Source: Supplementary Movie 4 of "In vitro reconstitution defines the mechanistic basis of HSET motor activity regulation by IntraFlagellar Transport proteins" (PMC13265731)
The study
The authors mix purified proteins in vitro, without cells, to test whether and how the IFT proteins IFT52 and IFT70 affect HSET (KIFC1), a human kinesin-14 with two microtubule-binding sites.

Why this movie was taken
It is part of a microtubule sliding assay. Biotinylated, GMPCPP-stabilised template microtubules are fixed to a passivated coverslip; free, non-biotinylated microtubule seeds are added with the motor and ATP. Left panel: GFP-HSET alone (50 nM). Right panel: GFP-HSET (50 nM) pre-incubated with IFT52/70 (100 nM). Only the GFP-HSET channel (488 nm, greyscale) is shown, so brightness reports the motor, not tubulin; templates and seeds carry Atto565 tubulin, shown in a separate movie. TIRF microscopy, 100x objective, one frame per minute, 31 frames, clock 0 to 30 min. There is a scale bar at lower right, length not stated.

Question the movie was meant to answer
How do the GFP-HSET signal and the microtubules it marks behave over 30 min with and without IFT52/70?

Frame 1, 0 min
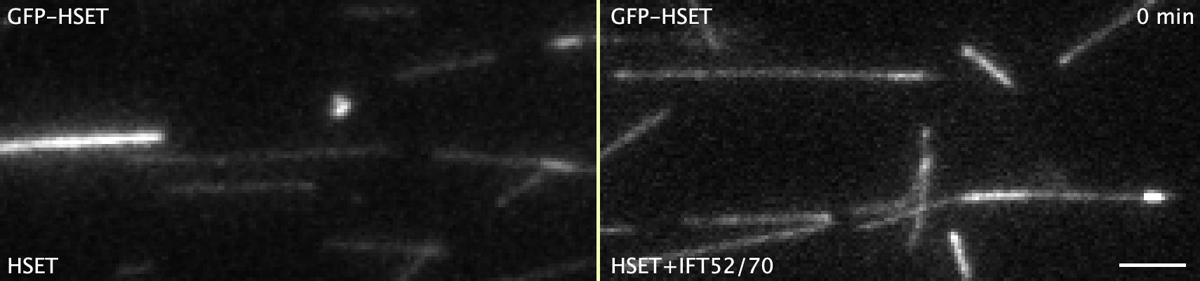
HSET is a minus-end-directed kinesin-14 with an ATP-driven motor domain at one end and a second, ATP-independent microtubule-binding site in its tail. In other work, kinesin-14s crosslink two microtubules with these sites, slide antiparallel pairs and hold parallel pairs static (PMC5992172), which helps focus spindle poles and cluster extra centrosomes. IFT52 and IFT70 belong to the IFT-B complex, best known for carrying cargo in cilia; IFT-B proteins also bind HSET directly (PMC7271317). The experiment asks whether binding them changes how HSET loads onto microtubules, bridges them and moves free seeds along anchored templates. GMPCPP keeps the lattices stable, so changes in length should mostly reflect sliding or motor redistribution, not tubulin turnover.

HSET already decorates microtubules in both mixtures. Alone, it coats most filaments weakly but one segment very strongly; the companion tubulin movie of this field shows an intensely labelled rod there, probably a seed or bundle that engages both binding sites. A compact HSET spot nearby is also rich in tubulin, so probably a very short seed. With IFT52/70, HSET marks long, dim templates and short, tubulin-bright seeds. One seed makes the brighter stretch at an end of the upper horizontal filament; another makes the concentrated spot at an end of the lower one, so that spot alone does not identify a minus end. The bright stretch farther back on the lower filament carries no bright seed and may be overlapping templates. One frame cannot show sliding, and brightness cannot be compared between panels unless their display scaling matches.

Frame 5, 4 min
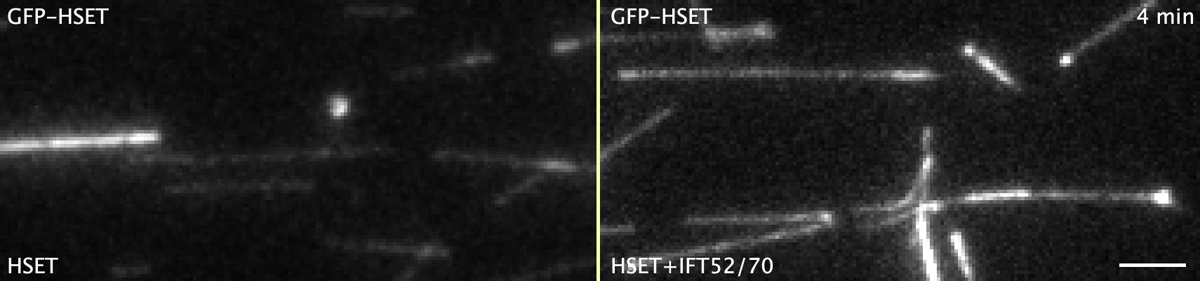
With IFT52/70, HSET appears to capture a microtubule at a filament crossing. HSET concentrates into a spot there by 3 min, and by 4 min a strongly HSET-coated filament leads away from it, with a short arm along the crossing template. The companion tubulin movie shows a bright, long seed arriving at 4 min, most likely landing from solution, though it could have slid in between frames. The arm carries little extra tubulin, so it is probably motors spreading onto the template. Near the upper edge, a blurred filament sharpens into a bright rod, consistent with a loosely tethered seed settling toward the glass.

HSET also builds up at one end of the upper diagonal filament, where no bright seed lies; minus-end-directed walking followed by retention would explain this, but polarity is unmarked. The end spot on the lower horizontal filament shifts for another reason: the short seed there pivots about the template's tip, pointing a different way almost every minute. HSET therefore holds it by one end as a flexible hinge. The bright putative overlaps show no clear sliding.

HSET alone keeps nearly the same pattern, with no clear capture, end build-up or sliding so far.

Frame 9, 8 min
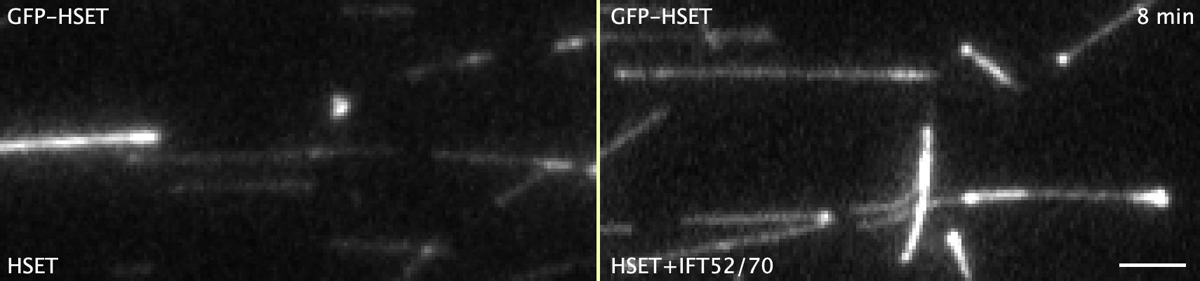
With IFT52/70, HSET now slides the captured microtubule along the upright template. At 5 min most of its bright signal sits at the crossing. By 6 min it forms a straight rod overlapping the upright filament, and it advances until HSET fills that filament's upper end at 8 min. In the companion tubulin movie the seed's leading tip moves steadily, at a little over a third of a scale bar per minute, so this is transport and not only motor spreading. The trailing part swings aside and brightens, probably because a free tail settled into the evanescent field.

The short HSET-rich arm at the crossing becomes a spot that travels stepwise along the horizontal filament and joins its bright stretch by 8 min. No tubulin seed accompanies it, so it is probably a motor cluster; in other work multi-motor HSET clusters walk toward minus ends (PMC6037785). It heads toward the seed-capped end, which supports that end as minus. There the hinged short seed keeps pivoting until 7 min, then folds back along the template at 8 min, and HSET spreads over the new overlap.

The rod near the upper edge shortens and dims after 6 min, so its attachment is probably unstable.

HSET alone shows no transport within the field, but a bright HSET tip enters at one edge at 8 min.

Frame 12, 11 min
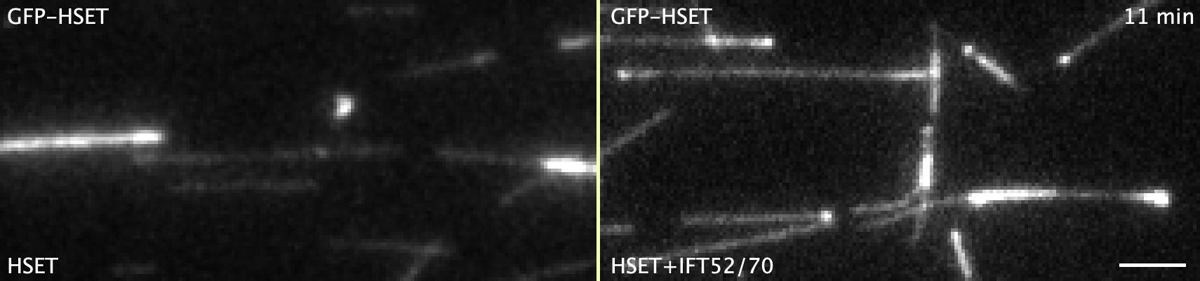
With IFT52/70, HSET keeps driving the captured microtubule along the upright template until its leading part runs off the far end. A thin, weakly decorated segment extends beyond the bright stretch at 9 min and reaches the neighbouring horizontal filament by 10 min, while the trailing end passes the lower crossing. The strongly decorated stretch shrinks, as expected if HSET concentrates where both its sites can bridge two lattices. From 10 to 11 min neither end moves much and the leading part settles against the horizontal filament, which may hold it.

The lower horizontal bright stretch brightens at 10 min and then lengthens toward the capped end. The companion tubulin movie shows a new seed landing there at 10 min and moving bodily by 11 min, so this is sliding. The nearby short rod loses its HSET cap meanwhile but keeps its own tubulin, so it did not supply the seed. HSET also marks a bright segment near the upper edge at 11 min, where a seed has landed, perhaps the loosely tethered one seen earlier.

HSET alone is no longer static: the tip that entered at the field's edge becomes an intense stretch by 10 min, a tubulin-bright seed that has slid in and now overlies a short fixed one.

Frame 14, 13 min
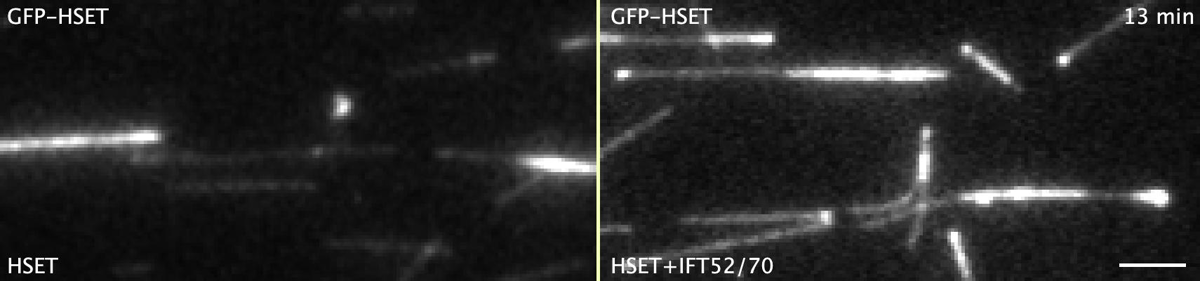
With IFT52/70, HSET appears to transfer the captured microtubule from one template to another. At 12 min the microtubule extends farther past the upper horizontal filament, with only a thin stretch still linking it to the upright template. By 13 min this crossing segment has gone, and HSET strongly coats a long part of the horizontal filament. In the companion tubulin movie the seed now on the horizontal filament matches the lost one in length, about two and a half scale bars, which favours transfer over the landing of another seed. Motors at the crossing probably gripped both lattices and zippered the microtubule into alignment once its trailing end slipped free, though the one-minute gap hides the step. The upright template keeps an HSET-rich upper end, much as before the seed arrived.

On the lower horizontal filament, HSET slides the newly landed seed toward the capped end. Both ends of the seed move, so the bright stretch lengthens because it leaves an older HSET-rich stretch behind. On the topmost filament another seed enters at the field's edge at 13 min.

HSET alone now shows movement too: the intense stretch at the field's edge advances inward by about a third of a scale bar from 11 to 13 min, supporting sliding, though its rear remains outside the field.

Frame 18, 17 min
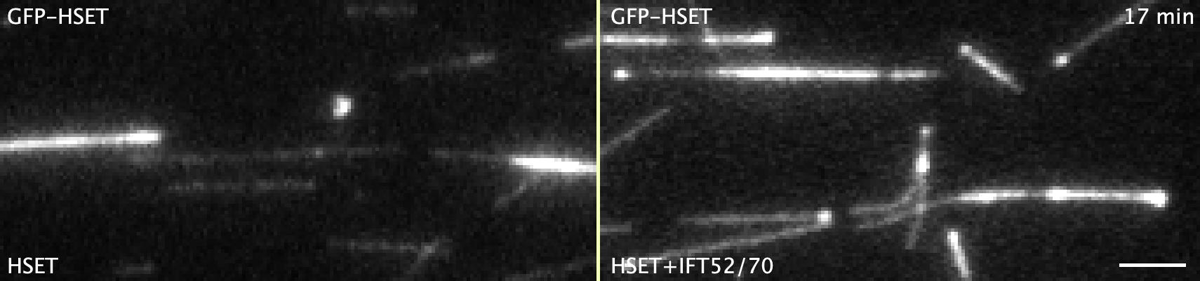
With IFT52/70, HSET now slides the transferred microtubule along its new template. The front of the strongly decorated stretch moves toward the template's HSET-spotted end, and the rear emerges behind it at nearly constant length, so motor spreading alone fits poorly. After a slow first minute it covers about one scale bar by 17 min. The weaker HSET segment uncovered behind it is the short seed that has sat fixed at that end from the start. The direction suggests that the spotted end is minus and the mobile pair antiparallel.

On the lower horizontal filament, the HSET-rich stretch splits at 16 min: the mobile seed moves on and meets the end cap, while the older HSET-rich stretch stays. On the topmost filament, the seed that entered at 13 min advances toward the stationary end rod by nearly three-quarters of a scale bar.

HSET alone nearly stalls its mobile overlap: the front creeps inward by only about a tenth of a scale bar in four minutes. The intense overlap at the opposite edge has not moved at all, as expected of a parallel or otherwise locked pair, though polarity is unmarked. Single events cannot establish an effect of IFT52/70.

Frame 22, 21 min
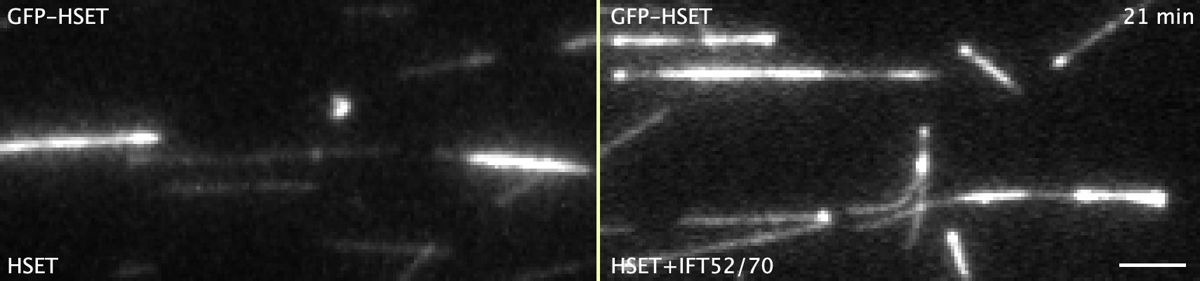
With IFT52/70, HSET carries the transferred microtubule toward the template's spotted end at a steady pace, both ends of its strongly decorated stretch advancing together by roughly four-fifths of a scale bar. Constant length and speed fit many motors sharing the load.

Other seeds slow near obstacles. On the lower horizontal filament, the rear of the mobile overlap closes on the end cap until 19 min, then pauses. The companion tubulin movie explains why the front seems fixed: the seed is sliding over the short seed that caps the template, and its tip has not yet passed that cap's far end. HSET may now bridge several lattices there and hold them. On the topmost filament, the newer seed advances slightly, then stalls short of the end rod.

HSET alone now transports cargo at a similar pace: its mobile overlap advances unevenly, fastest from 19 to 20 min, and its rear clears the field's edge by 21 min, showing a seed of finite length and not a spreading front of motors. It covers about two-thirds of a scale bar if both panels share one scale. The opposite overlap remains fixed.

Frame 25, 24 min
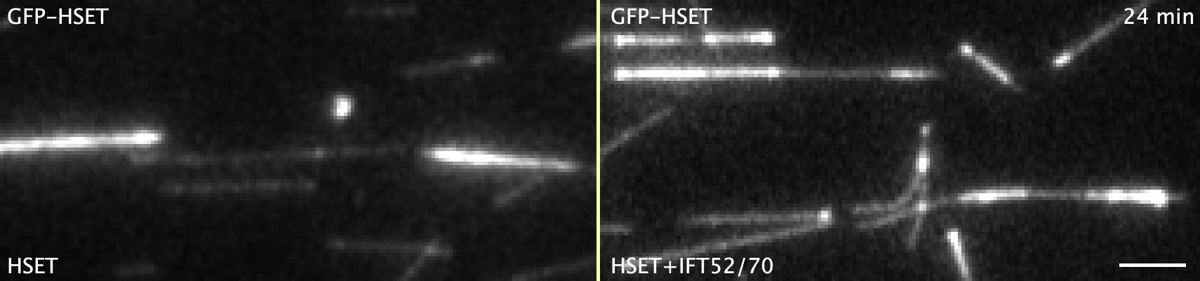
With IFT52/70, HSET delivers the transferred microtubule to the template's spotted end. The leading edge of the strongly decorated stretch merges with the end spot by 23 min. Its rear keeps pace at about a quarter of a scale bar per minute, so reaching the end has not yet stalled the seed. On the lower horizontal filament, the overlap's rear again closes on the cap after its pause. A faint extension protrudes beyond the cap by 24 min, and the companion tubulin movie confirms it as the seed's tip, now past the template's end and losing overlap. It could still detach.

HSET alone drives its mobile overlap inward by about two-thirds of a scale bar, about as far as the IFT52/70 seed if scales match. Its front reaches and passes the end of its own template between 23 and 24 min. The trailing part that lags and dims is a short seed fixed on the template since the start, from which the mobile seed is withdrawing, so the signal there reports loss of overlap and not motors running forward. The opposite overlap stays fixed.

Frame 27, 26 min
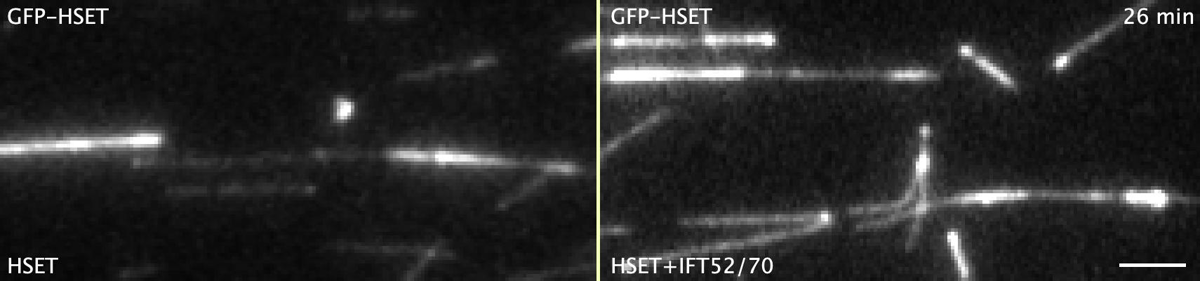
With IFT52/70, HSET now drives the transferred microtubule off its template's spotted end. The overlap's rear keeps advancing at about a quarter of a scale bar per minute, while HSET extends slightly past the old end position by 26 min. The strongly decorated stretch therefore shortens by about a fifth. The companion tubulin movie shows the seed itself running past the template's end to the field's edge, so it is overhanging and losing overlap. On the lower horizontal filament, the overlap's rear closes sharply on the cap by 25 min and then disappears into it. A weakly decorated extension now reaches the field's edge beyond the cap, again an overhanging seed.

HSET alone also keeps sliding its mobile seed, whose front covers about half a scale bar. The rear now separates from the short fixed seed near a filament crossing, and the mobile seed keeps a constant length of about two scale bars throughout, so this is movement and not redistribution of motors. Its front overhangs its own template and reaches the near end of the next filament by 26 min, with weaker HSET on that part. The opposite overlap remains fixed.

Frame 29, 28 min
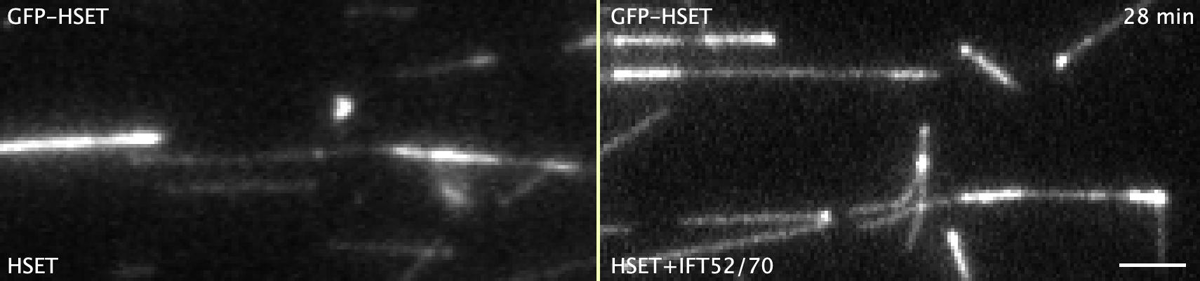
With IFT52/70, HSET keeps pushing two seeds off their templates. On the template with the spotted end, the transferred microtubule's overlap shrinks to roughly half as its rear advances at about half a scale bar per minute, about twice the earlier pace. Shorter overlap may mean fewer bridging motors resisting one another, though the saturated HSET signal cannot show whether motor density changed.

On the lower horizontal filament, the extension beyond the cap swings from nearly in line to almost perpendicular by 28 min. In the companion tubulin movie this arm is almost as long as the seed that slid in, so the seed has probably left the template almost completely and is held only by its trailing end. No sharp bend in a stiff microtubule is then needed. If the pair was antiparallel, the trailing end is the seed's minus end, so HSET would be holding two minus ends together, the arrangement that focuses a spindle pole.

HSET alone stops advancing its mobile seed once its front has met the neighbouring filament. A blurred HSET-rich body appears beside it at 27 min and stays. It has no tubulin counterpart, so it is probably a motor cluster; whether it impedes sliding is unclear.

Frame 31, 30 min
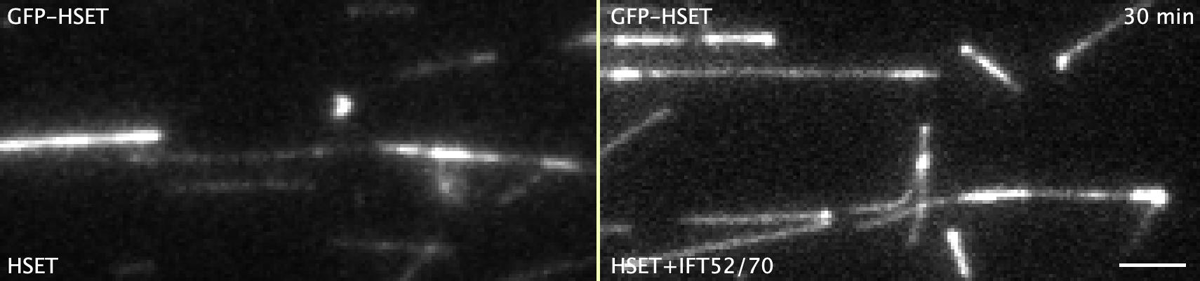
With IFT52/70, HSET has driven the transferred microtubule almost off its template by the end of the movie. The rear of the overlap advances another half scale bar, cutting the strongly decorated stretch to about 40% of its 28-min length. That is roughly a quarter of a scale bar per minute, so the faster pace of the preceding two minutes has not lasted, yet the few remaining motors still move the seed. A small HSET cluster appears just behind the rear at 30 min, probably motors left on the template; detachment itself is not seen.

On the lower horizontal filament, the arm leans forward at 29 min, then swings past perpendicular until it points partly back along the template. HSET still holds the slid seed by its trailing end as a loose hinge, so the seed pivots freely without detaching.

HSET alone shows no further transport. The HSET signal creeps forward by at most about a tenth of a scale bar, but the seed itself does not move in the companion tubulin movie, so motors are probably redistributing. The blurred body stays tethered and dims. HSET thus transports microtubules in both mixtures; these few events cannot show whether IFT52/70 changes sliding speed.

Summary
HSET is a minus-end-directed kinesin-14 whose two microtubule-binding sites let it bridge filaments. It concentrates in overlaps and moves seeds along templates in both mixtures, as the companion tubulin movie of the same field confirms. With IFT52/70, a long seed was captured at a crossing by 4 min and moved along the upright template until 11 min. By 13 min it had apparently transferred to the upper horizontal template. It then slid toward the HSET-spotted end, reached it by 23 min and had nearly left the template by 30 min. On the lower filament, a second seed landed at 10 min, slid over a short seed capping the template's end, and finally swung from that end.

With HSET alone, one intense overlap never moved. A seed entered at the opposite edge from 8 min, nearly stalled from 13 to 17 min, then slid inward past its template's end and stopped after 26 min, when its front had reached the next filament. Antiparallel pairs would slide and parallel pairs lock, but polarity was unmarked.

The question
The movie answers this partly. HSET alone shows one fixed overlap, and a mobile seed that moves away from another, short fixed seed (11, 17, 26 min). With IFT52/70, HSET shows more events in this field: capture, sliding, probable transfer, end retention and near-departure from templates (11, 17, 26, 30 min). Seeds stay fixed there too, including one at an end of the upper horizontal filament. IFT52/70 therefore does not block bridging or sliding. From 17 to 26 min the main mobile seeds advance similarly, about two scale bars each if scales match, so faster sliding is not shown. With one field per mixture, unmarked polarity and unknown display scaling, differences in frequency, speed or binding remain unproven.

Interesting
1. The IFT52/70 seed appears to change templates between 12 and 13 min. HSET at crossings may hand microtubules between filaments, which could help organise a spindle network. I am fairly sure, because the seed has the same length before and after, but the step fell between frames. Faster imaging of uniquely labelled seeds would test it.

2. The same seed doubles its speed from 26 to 28 min as it overhangs, then falls back from 28 to 30 min as the overlap shrinks further. Overlap length alone therefore does not set the speed. In other work, kinesin-14 slides more slowly where motors are denser (PMC7244531), so retained motors may act as a late brake. The speed change is clear, its cause a guess. Measuring speed against overlap length and unsaturated motor signal in many pairs would test it.

3. HSET holds microtubules at template ends as flexible hinges. A short seed pivots at the lower template's tip from 1 to 7 min before folding onto it, and the seed that slides there later swings by its trailing end from 28 to 30 min. If the pair was antiparallel, sliding has brought two minus ends together, a first step toward a focused pole. I am fairly sure of the hinging, less of the polarity. Polarity-marked microtubules would test it.

